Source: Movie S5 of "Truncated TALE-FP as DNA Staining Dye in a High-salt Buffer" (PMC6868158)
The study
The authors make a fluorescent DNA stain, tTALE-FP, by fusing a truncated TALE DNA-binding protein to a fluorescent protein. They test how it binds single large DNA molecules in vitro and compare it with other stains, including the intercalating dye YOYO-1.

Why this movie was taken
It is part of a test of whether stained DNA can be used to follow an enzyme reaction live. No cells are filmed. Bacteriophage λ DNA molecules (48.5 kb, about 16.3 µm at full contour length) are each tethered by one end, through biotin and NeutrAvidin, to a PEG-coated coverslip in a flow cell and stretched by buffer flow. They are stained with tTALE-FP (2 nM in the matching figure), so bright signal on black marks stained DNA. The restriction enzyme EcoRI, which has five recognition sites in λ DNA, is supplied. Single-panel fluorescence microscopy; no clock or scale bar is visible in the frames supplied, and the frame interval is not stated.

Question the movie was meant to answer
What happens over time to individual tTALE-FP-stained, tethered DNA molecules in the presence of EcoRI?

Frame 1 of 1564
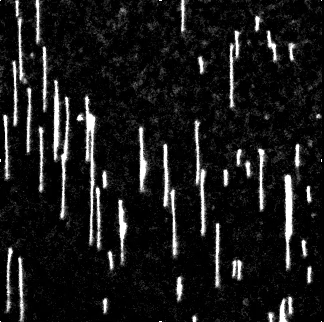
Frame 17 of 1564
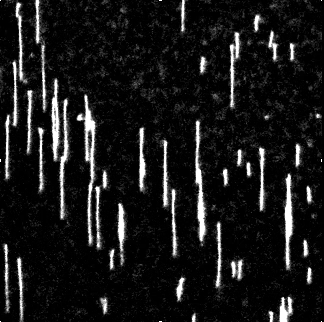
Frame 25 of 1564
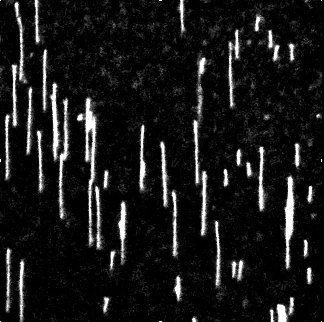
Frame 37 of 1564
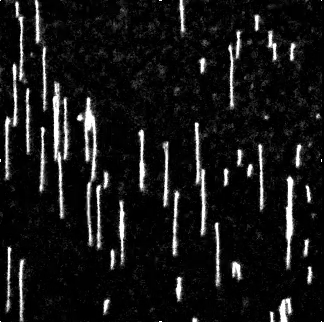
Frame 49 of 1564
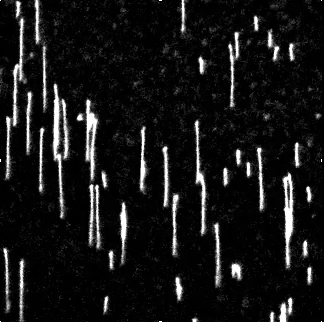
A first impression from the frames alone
Stubs and intact molecules are spatially segregated before the first visible cut. Seen: at frame 1 most molecules on one side of the field are short, while on the crowded side nearly all are full length and few are stubs, although both are in one flow. Random cleavage before recording should mix the two. Inference: enzyme or Mg2+ may have arrived first on one side as a laminar front, flow or shear may differ across the channel, or earlier illumination or a surface difference may have affected one side. Later first cuts do not sweep neatly across the field, so the asymmetry may belong to the period before recording.

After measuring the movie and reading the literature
Pre-cut DNA sits on one side
When this film of DNA being cut begins, 17 of the 20 already shortened molecules lie in the right half while 18 of the 27 intact ones lie in the left half, but this is one field with no earlier image, so what caused the split cannot be told.

The cause of this pattern cannot be tested with these files: no image before the enzyme, no neighbouring field and no record of when EcoRI arrived.

The pattern itself is there. Of 47 lambda molecules away from the frame edge at frame 1, the left half holds 18 intact and 3 short, the right half 9 intact and 17 short. The split runs across the flow, not along it, and survives a test in which any direction could have been chosen (p=0.0002). It is graded, not an edge.

The short molecules look like real, site-specifically cut lambda: 16 of 19 measured lie between 0.22 and 0.31 of full length, and seven that were cut again gave the same small piece as intact molecules do.

After frame 1 no significant side difference was found. First-cut rates differ 1.2-fold (8 right, 18 left events, p=0.66); the next step is 2.5-fold faster on the right, on 18 events (p=0.15). That last number leans towards a lasting right-hand advantage and cannot be dismissed. Fourteen isolated full molecules stretch equally across the field, which argues against a flow difference.

Two accounts remain. EcoRI may already have cut more on the right before recording. Supporting this, 7 of 8 tabulated first cuts before frame 260 leave the same ~17-px piece, against 1 of 14 later. Or the molecules were shortened before this enzyme was added. Supporting that, the initial stubs are 10% shorter than like pieces formed in the film, and none had yet reached 9 kb. Both points weakened on checking. In the XhoI film, single-site stubs vary by more than 10%, and one shrinks from 49 to 31 px. The chance of seeing no 9-kb piece ranges from 0.002 to 0.15 with the rates assumed. I put EcoRI acting earlier at 0.45 and prior shortening at 0.35. A narrow enzyme front, the reader's idea, needs a 13-20 s delay within 68 µm of a 3-mm channel; possible in laminar flow, but lucky.

The one usable control, S4, shows no significant segregation overall (22 short, 42 intact, p=0.21), with a weak post hoc lean (p=0.045). The others could not test it.

The paper shows one molecule's kymograph (Fig 7C) and comments on the final pieces, not on position or the starting state. The nearest paper opened, PMC7581773, treats reagent gradients in flow cells, not digestion. What is left is a practical caution for this one film: its digestion has no common time zero, and stubs at frame 1 should not be assumed to be EcoRI products.

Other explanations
1. Molecules shortened before this EcoRI exposure and unevenly loaded or handled: about 0.35. FOR: shorter stubs; no 9-kb pieces; S4 also has 10 of 22 short molecules at 0.21-0.28 of full length before its loss; XhoI used elsewhere would leave 15.0 kb, and the interpolated mean is 15.3 kb. AGAINST: S3 shows one site can spread more than this 10%; three stubs (x=112, 234, 240) match 16.7 kb; random loading should mix; carry-over is conjecture.
2. A narrow lateral enzyme front specifically (a subset of the leading account): about 0.15. AGAINST: the field is 68 µm of a 3-mm wide channel, 12-ms transit, so an edge would have to fall in about 2% of the width. It is possible: in steady laminar flow an edge 10-25 µm wide can persist (inference); without flow it would blur in about 10 s.
3. Chance cluster: about 0.1. Any-direction p=0.0002, but one field picked after looking, and S4 leans weakly the same way post hoc.
4. Local surface patch: about 0.05, untested.
5. Flow or shear difference: about 0.03; equal extension in 14 of 14 isolated molecules argues against.
6. Earlier illumination: about 0.02; breaks would be random in length, and the source says this dye does not photocleave.

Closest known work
Nearest opened: PMC7581773 (passages), reagent gradients and exchange times in single-molecule flow cells. Same: uneven reagent arrival can distort apparent kinetics. Differs: no restriction digestion or lateral map of cut molecules in the passages read. Left as new: only the one-field left-right map of pre-cut lambda. PMC4705684 (opened at passages): same group's earlier dye on tethered lambda; no EcoRI time course in the passages read. PMC13398501, PMC9412447, PMC8280724: search openings only. Seven searches found no report of this pattern; the older EcoRI site-preference literature was not reached.

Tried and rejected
My first draft preferred preformed ~15-kb pieces on stub length and the missing 9-kb pieces; checked against S3 and across plausible rates both arguments weakened, so I lowered it. Automatic column traces merge overlapping tethers, so classes and cut times were read from kymographs, not blinded. The S3 tracer also merges neighbours, so only isolated stubs are used there. An argument that diffusion alone excludes a lateral front was dropped: under flow the fluid is renewed every 12 ms. Display gradient rejected. Sharp front not seen: the fraction is graded. Near-identical neighbours (138 of 521 kept pairs) fit a film played faster than the camera (inference). A check's cut table omits x=92, 17 and 182; a check includes them.

